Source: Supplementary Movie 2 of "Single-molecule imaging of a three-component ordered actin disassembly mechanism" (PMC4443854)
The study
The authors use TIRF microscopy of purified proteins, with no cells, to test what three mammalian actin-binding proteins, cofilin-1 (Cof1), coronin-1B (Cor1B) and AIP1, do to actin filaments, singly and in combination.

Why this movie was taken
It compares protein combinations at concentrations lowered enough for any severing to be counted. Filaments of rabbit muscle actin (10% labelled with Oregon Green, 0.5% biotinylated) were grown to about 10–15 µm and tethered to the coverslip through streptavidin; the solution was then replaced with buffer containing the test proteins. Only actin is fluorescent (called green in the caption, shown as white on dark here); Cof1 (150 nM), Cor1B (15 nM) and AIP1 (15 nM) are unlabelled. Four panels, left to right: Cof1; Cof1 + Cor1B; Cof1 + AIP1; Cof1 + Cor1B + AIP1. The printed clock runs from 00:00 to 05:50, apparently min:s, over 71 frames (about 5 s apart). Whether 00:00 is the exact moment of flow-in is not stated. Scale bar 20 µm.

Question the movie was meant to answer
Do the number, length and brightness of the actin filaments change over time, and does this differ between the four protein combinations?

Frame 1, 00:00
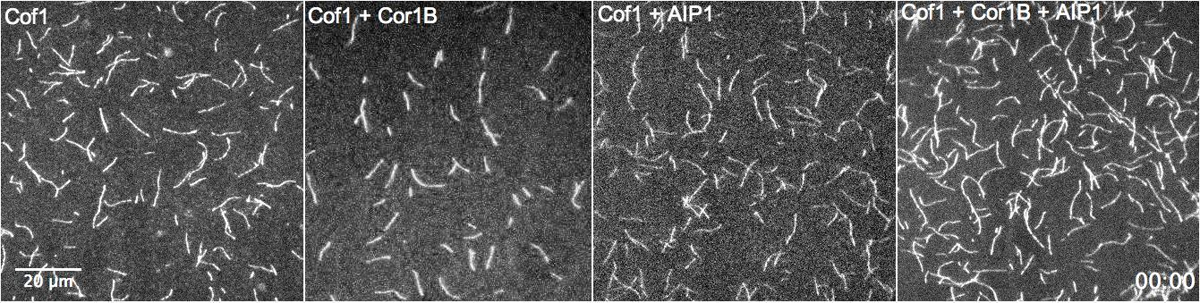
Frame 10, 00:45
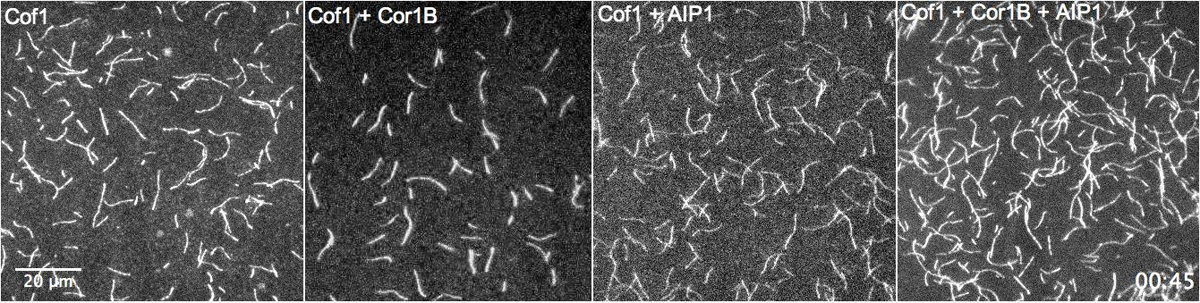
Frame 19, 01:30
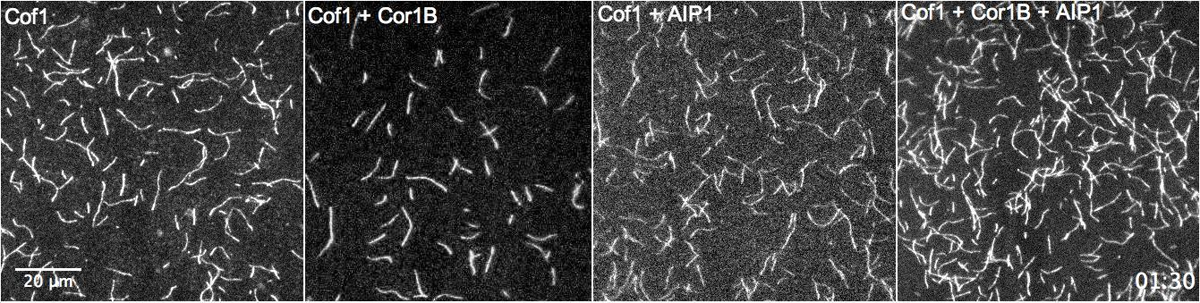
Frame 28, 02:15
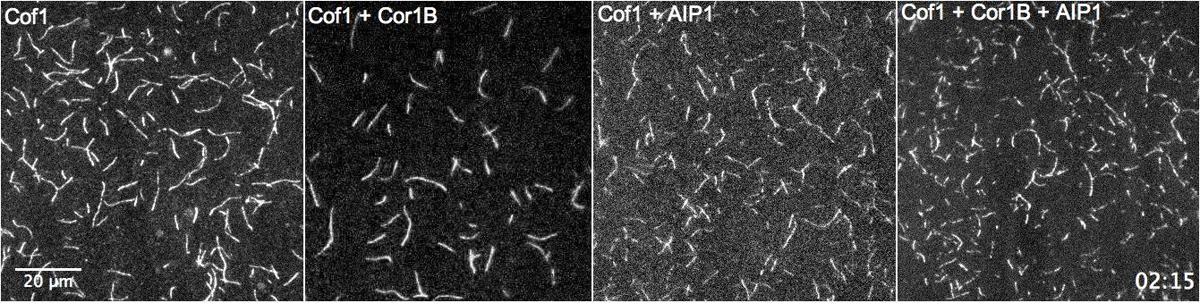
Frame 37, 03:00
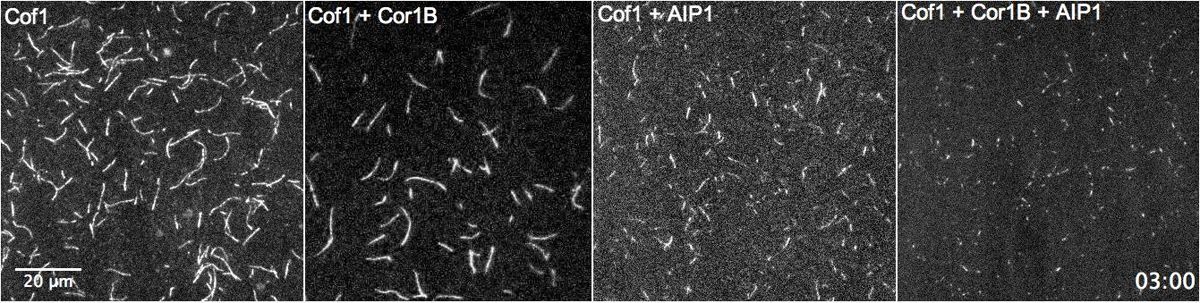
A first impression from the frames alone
Among the earliest losses is a long, weakly tethered tail that swings just before it is cut near its base. A tail more than about 10 µm long points away from the cluster until about 01:00. It seems to swing to the other side at 01:10–01:20, and by 01:30 only a stub and a short piece near the base remain. The swing falls within the inferred solution exchange, so flow drag or bending may have chosen this break site while cofilin was still loading. Well-anchored neighbours keep their contours longer. If this is general, part of the apparent three-protein speed could be mechanical. From other work, bending and tethering are known to influence cofilin severing.

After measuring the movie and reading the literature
Flow swings loose actin tail before it breaks
As the test proteins wash in, one loosely held 11 µm actin filament tail swings from pointing down to pointing up in about 25 seconds and then breaks up, but its timing fits the published severing rate and nothing here shows that the motion caused the cut.

What is not tested comes first: no controlled flow, no reliable tally of moving against held filaments, and no visible cut site. The causal claim therefore cannot be judged.

When buffer is exchanged over filaments held at scattered points, loose lengths can turn with the flow. One tail in the three-protein panel does this. About 11 µm long, it hangs below a cluster and flexes from the first frame. From frame 13, as background begins to fall, it turns from roughly -75 to +65 degrees by frame 18. Two other long tails nearby also move upward, 3 of 3, and one loose fragment rises at about 0.8 µm/s. Across the whole panel I found no clear drift, so flow is supported locally.

The ending is less clear than first described. The tail looks continuous at 01:25 and broken at 01:30, and its signal is gone by about 01:45. It is crossing other filaments just then. The proposed stub is largely a parallel neighbour present from the start, and the short piece below it appears when the tail points the other way. The swing is confirmed and lasts longer than stated; the basal cut is not.

It is an early loss: only 2 of 50 stationary segments had a gap by frame 19, or 2-8 of 56 under other settings. But the comparison is biased. A cut in a held filament leaves both ends in place, whereas a loose piece drifts off. The tail is also more than twice the typical segment length, and longer static segments gap earlier. The paper's curve gives about 0.025 breaks per µm at 30 s, about 0.28 for this tail, so its break is ordinary. Against that, even static segments over 6 µm gap no earlier than frames 18-22.

Bending could have helped: flow-bent filaments are cut faster by ADF/cofilin. Two of three moving tails break by about frame 20; the third lasts to about frame 22. My two would-be counterexamples in the control panels did not survive rechecking. AIP1-only filaments wave for about 14 minutes, but lack cofilin. One Movie 1 tail swings and detaches, though its neighbours break within seconds.

The source paper does not discuss this. The mechanism is already in print; only its relevance to the three-protein mixture is open. A modest caution remains: wash-in can move loosely tethered filaments during the period when early severing is counted.

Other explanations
1. Flow bending locally speeds cofilin severing (about 22% as a contributor). FOR: sharper flow bends sever faster with ADF/cofilin; 2 of 3 moving tails break by about f20 and a lower-left tail fragments at f18-19. A Cof1-panel tail that appears at f18 looks separated from its cluster by f23-24, so it is not the counterexample I first took it for. AGAINST: cut site not placed at the bend; 1 of 3 moving tails lasts to about f22; the subject's contour stays whole through about 25 s of bending.
2. Drag tension alone (under 3%). Tension to 30 pN had almost no effect, though optical and magnetic trap work cited there reports protection. Drag here was not measured.
3. Peeling from a tether or neighbour and floating off whole (about 7%). FOR: departure point creeps. AGAINST: a detached distal piece and signal at the base both seem present at f19.
4. Misidentification of the swinging contour (under 5%): stepwise angles f12-18 link it. For the stub and near-base piece, misidentification is likely.
5. Twist constraint predicts the opposite order, held filaments severing faster. Not seen to dominate, but a held filament can hide its first cut; not testable here.

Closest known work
NEAREST: PMC7109186 (opened). Same: anchored filaments turned by flow; sharper flow-imposed bends are severed faster by ADF/cofilin; tension to 30 pN has almost no effect; twist constraint speeds severing up to 100-fold. Differs: controlled flow, no Cor1B or AIP1.
PMC10949937 (opened): Fig. S8, flow-induced curvature of cofilin-actin segments may accelerate severing; differs in fascin bundles.
PMC10111394 (opened): review stating cofilin severs bent regions more efficiently.
PMC4443854 (source, opened): no mechanics.
The primary Wioland 2019 paper is cited by these but was not found and not opened. Left as new: only whether this applies with coronin and AIP1 present; one search found nothing on that and this movie does not show it.

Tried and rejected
Whole-panel cross-correlation gave only small wobble vectors, no clear drift. Pairing of transient blobs gave only a weak upward bias (about 5 px). Automatic length of moving contours missed the subject tail in most frames, so no moving-versus-held statistic is claimed. Two controls I first proposed failed on rechecking: the Cof1 tail separates from its cluster by f23-24, and the kinked Cof1+Cor1B contour assembles from a second segment that appears at f10-14, so it is not shown to be one bent filament.

